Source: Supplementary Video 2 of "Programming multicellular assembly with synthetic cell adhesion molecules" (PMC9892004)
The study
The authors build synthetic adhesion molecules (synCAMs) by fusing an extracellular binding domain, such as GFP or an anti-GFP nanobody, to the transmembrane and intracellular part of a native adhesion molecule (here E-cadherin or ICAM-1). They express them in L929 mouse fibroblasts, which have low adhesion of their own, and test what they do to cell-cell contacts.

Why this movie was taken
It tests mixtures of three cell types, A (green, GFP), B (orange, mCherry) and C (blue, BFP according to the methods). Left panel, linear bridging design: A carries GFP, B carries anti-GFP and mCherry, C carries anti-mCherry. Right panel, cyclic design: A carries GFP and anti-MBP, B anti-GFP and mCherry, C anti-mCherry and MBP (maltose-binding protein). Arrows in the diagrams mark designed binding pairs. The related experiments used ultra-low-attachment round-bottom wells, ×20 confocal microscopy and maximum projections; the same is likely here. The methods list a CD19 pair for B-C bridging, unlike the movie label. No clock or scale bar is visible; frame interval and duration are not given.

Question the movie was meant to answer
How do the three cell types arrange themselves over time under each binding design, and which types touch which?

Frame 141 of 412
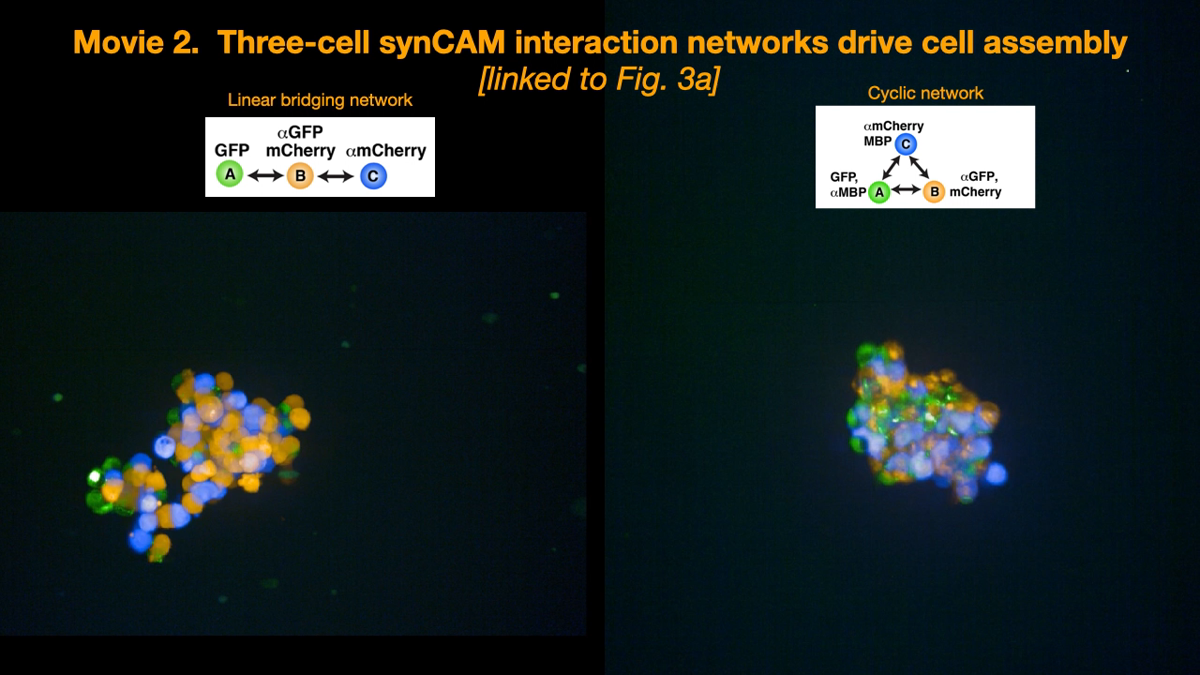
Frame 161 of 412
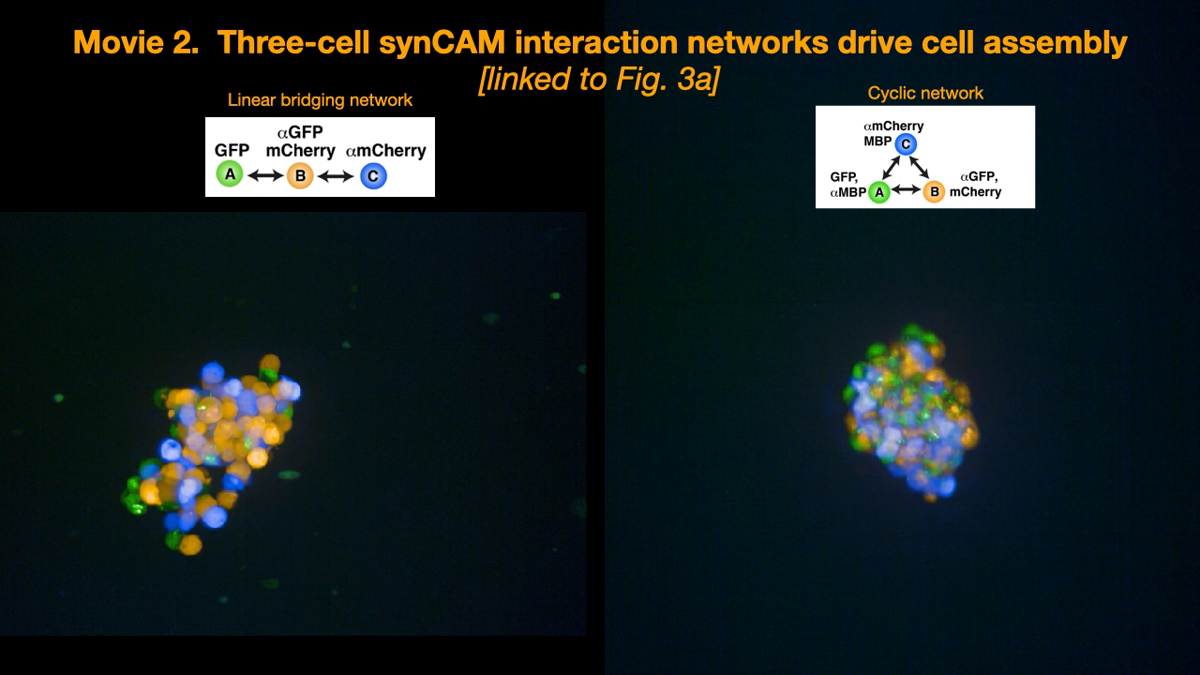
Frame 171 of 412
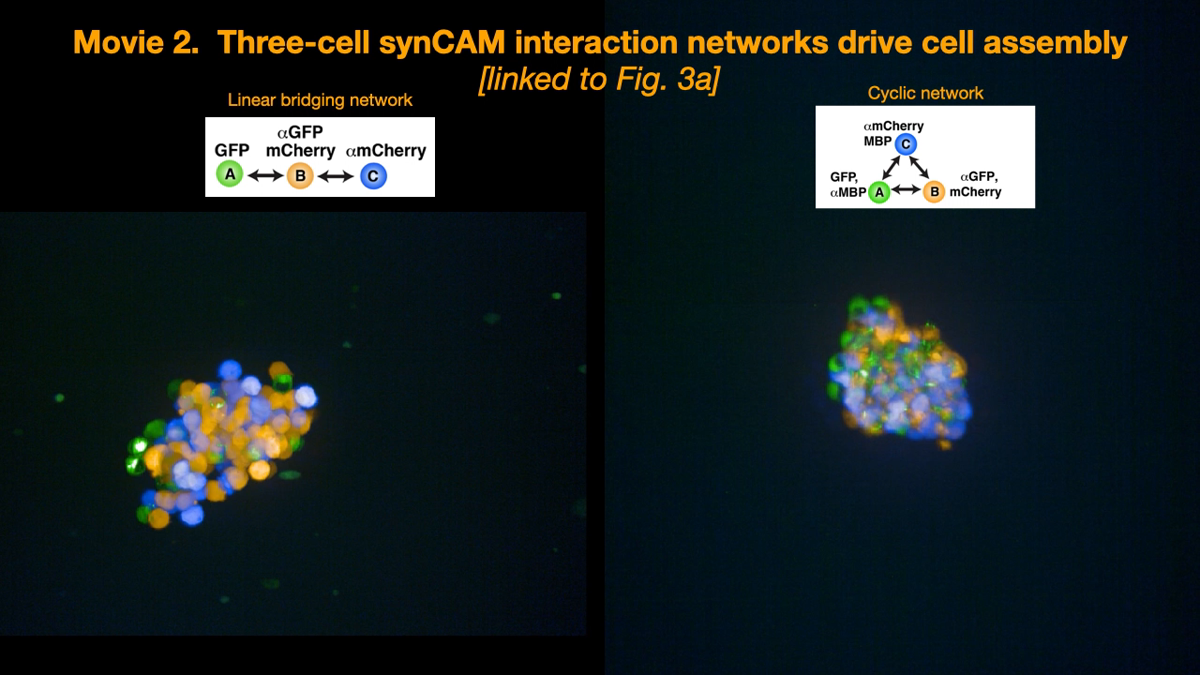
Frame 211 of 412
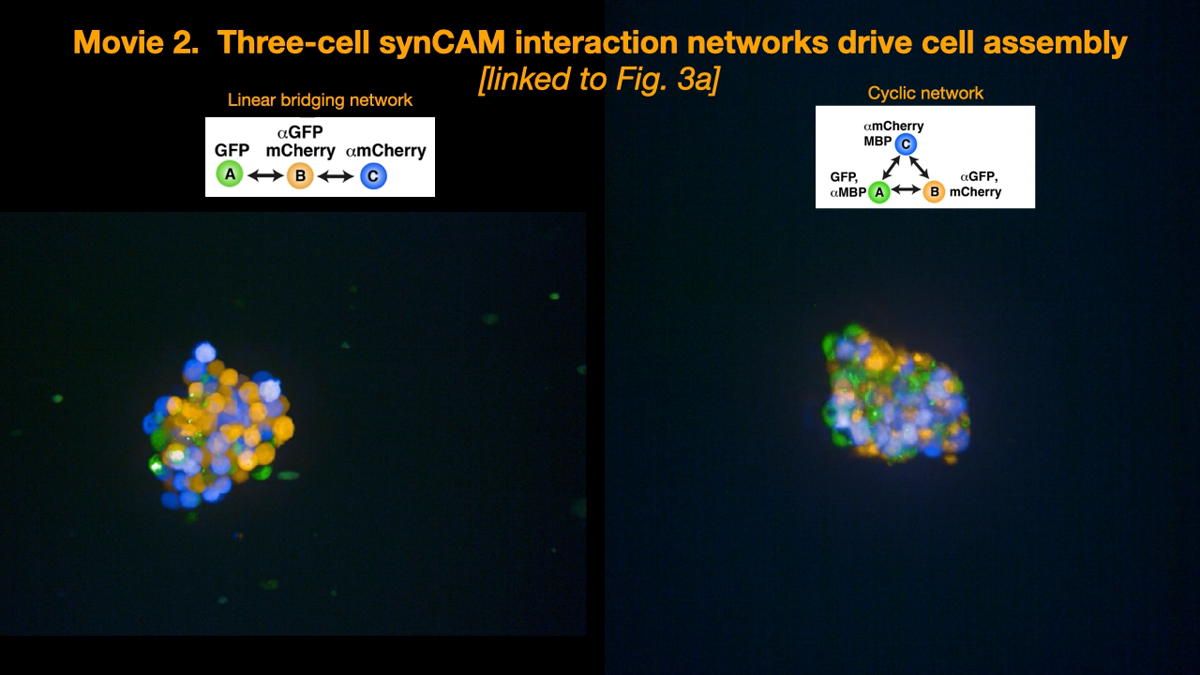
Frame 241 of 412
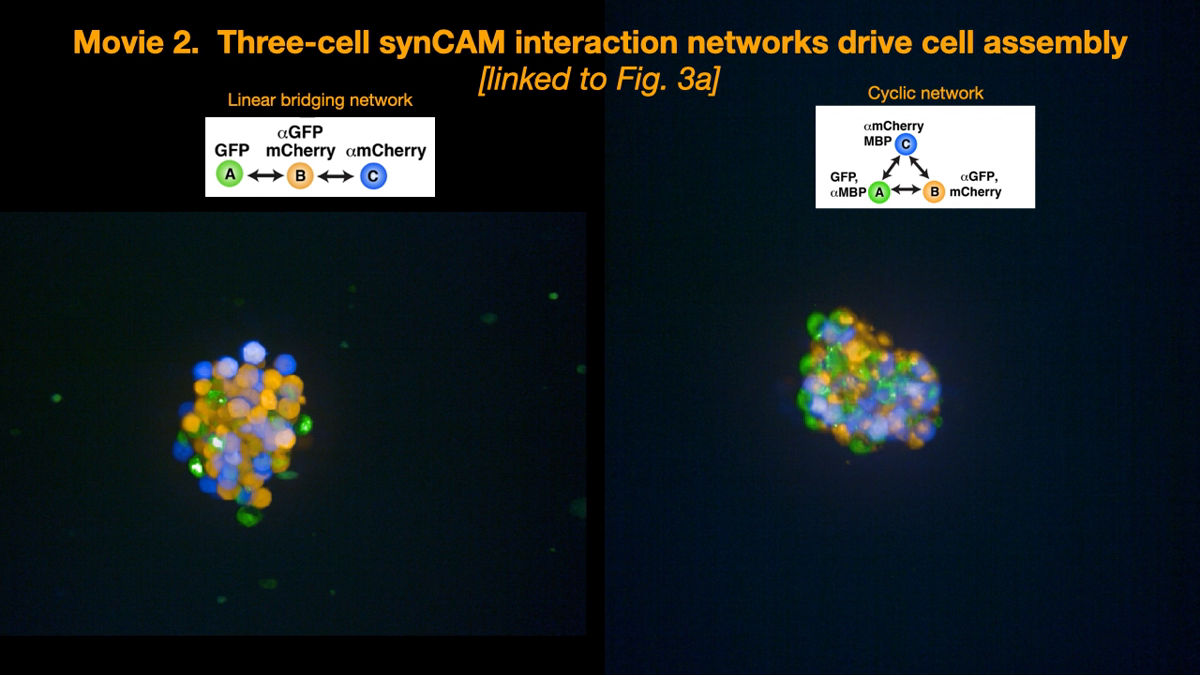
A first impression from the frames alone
Small GFP puncta appear on or in B cells, suggesting possible transfer from A. Seen: from about frame 155 tiny bright GFP dots overlie individual B cells, without the rim and body of an A cell around them, and similar dots remain through frames 186-241. The earlier notes discuss spots mainly in A cells and the cyclic mixture. Established knowledge: in other systems a receptor can pull its bound ligand into the receptor cell, sometimes with membrane. Inference: anti-GFP on B may remove GFP synCAM from A, which would gradually deplete the A-B bond. An A behind the B, or A debris on its surface, could look the same in a projection.

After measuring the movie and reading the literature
Green specks over orange cells: transfer not shown
Small green specks do lie over orange cells in one mixed aggregate, but in 3 of the 6 images that show the clearest example they belong to a cell-sized arc running beyond the orange cell, so a green cell's membrane lying against it is the likelier reading, and uptake was not tested.

The deciding tests cannot be run on this movie: there are no optical sections, no quenching of surface GFP and no separated B cells. Whether any B cell took up GFP is therefore untested. What can be said is that the specks are real, and that the clearest example does not require uptake.

The movie is one linear aggregate in 25 separate images, so frames 161-241 are nine images. After removing the green contributed by the orange and blue display colours, the large B cell is empty at frames 121-141 (maximum 12-17) and carries spots in the next six images (maximum 55-68).

In three of those six, the spots are the brightest part of a beaded arc about 16 pixels across, slightly smaller than a free A cell at about 20. It leaves the B outline and continues over a blue neighbour. A's GFP-rich membrane lying against or over B would do this; material inside B should not. Two results go against that reading. In the other three images mainly the part over the B remains. And no ordinary A body fills the arc: pasted A cells were detected 12/12 at 30% brightness, 8/12 at 20% and 0/12 at 10%. The source would have to be a dim or deep A, an A with its GFP drawn to the contact, or a fragment. I give membrane overlap about 65% for this one cell.

Across 23 images I counted 99 body-free specks over cells, but also 82 off cells, so debris and noise are common. Specks occur from frame 21, not first at 155. Over pure B there were 56, over pure C four, where area predicts about 44 and 15. That fits anti-GFP capture, but B cells sit beside A by design, and specks over mixed pixels match area (39 against 40). Fragmented A debris is present from the first image.

The passages I read do not mention uptake. The figures do show GFP spots inside the outlined anti-GFP cell: 2 of 9 pairs in Fig. 1c, 1 of 4 in Fig. 3a and some in Extended Data Fig. 7b. So transfer is plausible in this system. But the symmetric ECAD pair, which matches the A-B bond here, is clean in most of the seven examples shown at 3 h.

The kind of event is known: VE-cadherin is pulled whole into neighbours (PMC3946293). Only the synthetic bond would be new, and it is not shown here. Movies 3 and 4 were not examined.

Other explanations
1. Transfer of GFP synCAM from A to B: about 30% that some specks are this, about 20% for the large B. For: body-free spots over pure B 56 and pure C 4, against area-expected about 44 and 15; GFP spots inside the outlined anti-GFP cell in some published doublets. Against: the 39 spots over mixed B/C pixels match area expectation (40.0); images are not independent and B sits beside A by design, so contact alone predicts the bias; 82 spots lie off cells. By eye, most of the seven symmetric ECAD-ECAD doublets shown (Fig. 1c one, Fig. 3a one, Extended Data Fig. 1b four, 7b one) are clean on the B side, with faint signal in one or two. Other pictures warn against reading all B-side green as transfer: a DLL1 anti-GFP cell is diffusely green, and tether pairs have detached green bodies.
2. A debris stuck to B: about 40% for some specks. Fragmented GFP clusters are present at frame 1 and free green specks later.
3. Normal bright spots in an intact A at another depth: weak for the arc at 30% brightness or more, possible for dimmer A cells.
4. Compression, unmixing or clipping: unlikely as the whole cause, since the signal persists in 6 successive images without green clipping; it can distort faint spots and hides GFP in white-saturated centres.

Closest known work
Nearest known, opened: PMC3946293, VE-cadherin trans-endocytosis. Whole tagged VE-cadherin moves into the neighbouring endothelial or COS7 cell, with internalisation proved by antibody staining with and without permeabilisation. Same: an adhesion bond carrying a neighbour's labelled molecule into a cell. Differs: native homophilic cadherin, direct proof. Left as new, if real: the same with a synthetic GFP/anti-GFP adhesion bond; this movie does not show it.
PMC9892004 (source, opened): same receptor family, GFP spots visible inside some anti-GFP cells in doublets, not remarked on in the passages read.
PMC8161413 and PMC7956485 (abstracts only): trogocytosis reviews.
PMC10980822 (abstract only): surface anti-GFP nanobodies driving uptake of GFP-coated globules, not of a neighbour's protein.

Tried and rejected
Count of all body-free spots: too permissive, picked up background and interface points; replaced by spots with green excess of at least 25, of which 82 still lay off cells.
Late onset as a sign of transfer: rejected for the aggregate; specks occur from frame 21, and the rise from 3.3 to 5.6 per image is confounded by compaction.
B-over-C bias as proof of transfer: rejected, because A-B contact predicts it.
An ordinary intact A behind the large B: not supported at 30% brightness or more, 12/12 pasted cells would be seen.
Not run: measuring the large B before frame 121, and measuring movies 3 and 4.

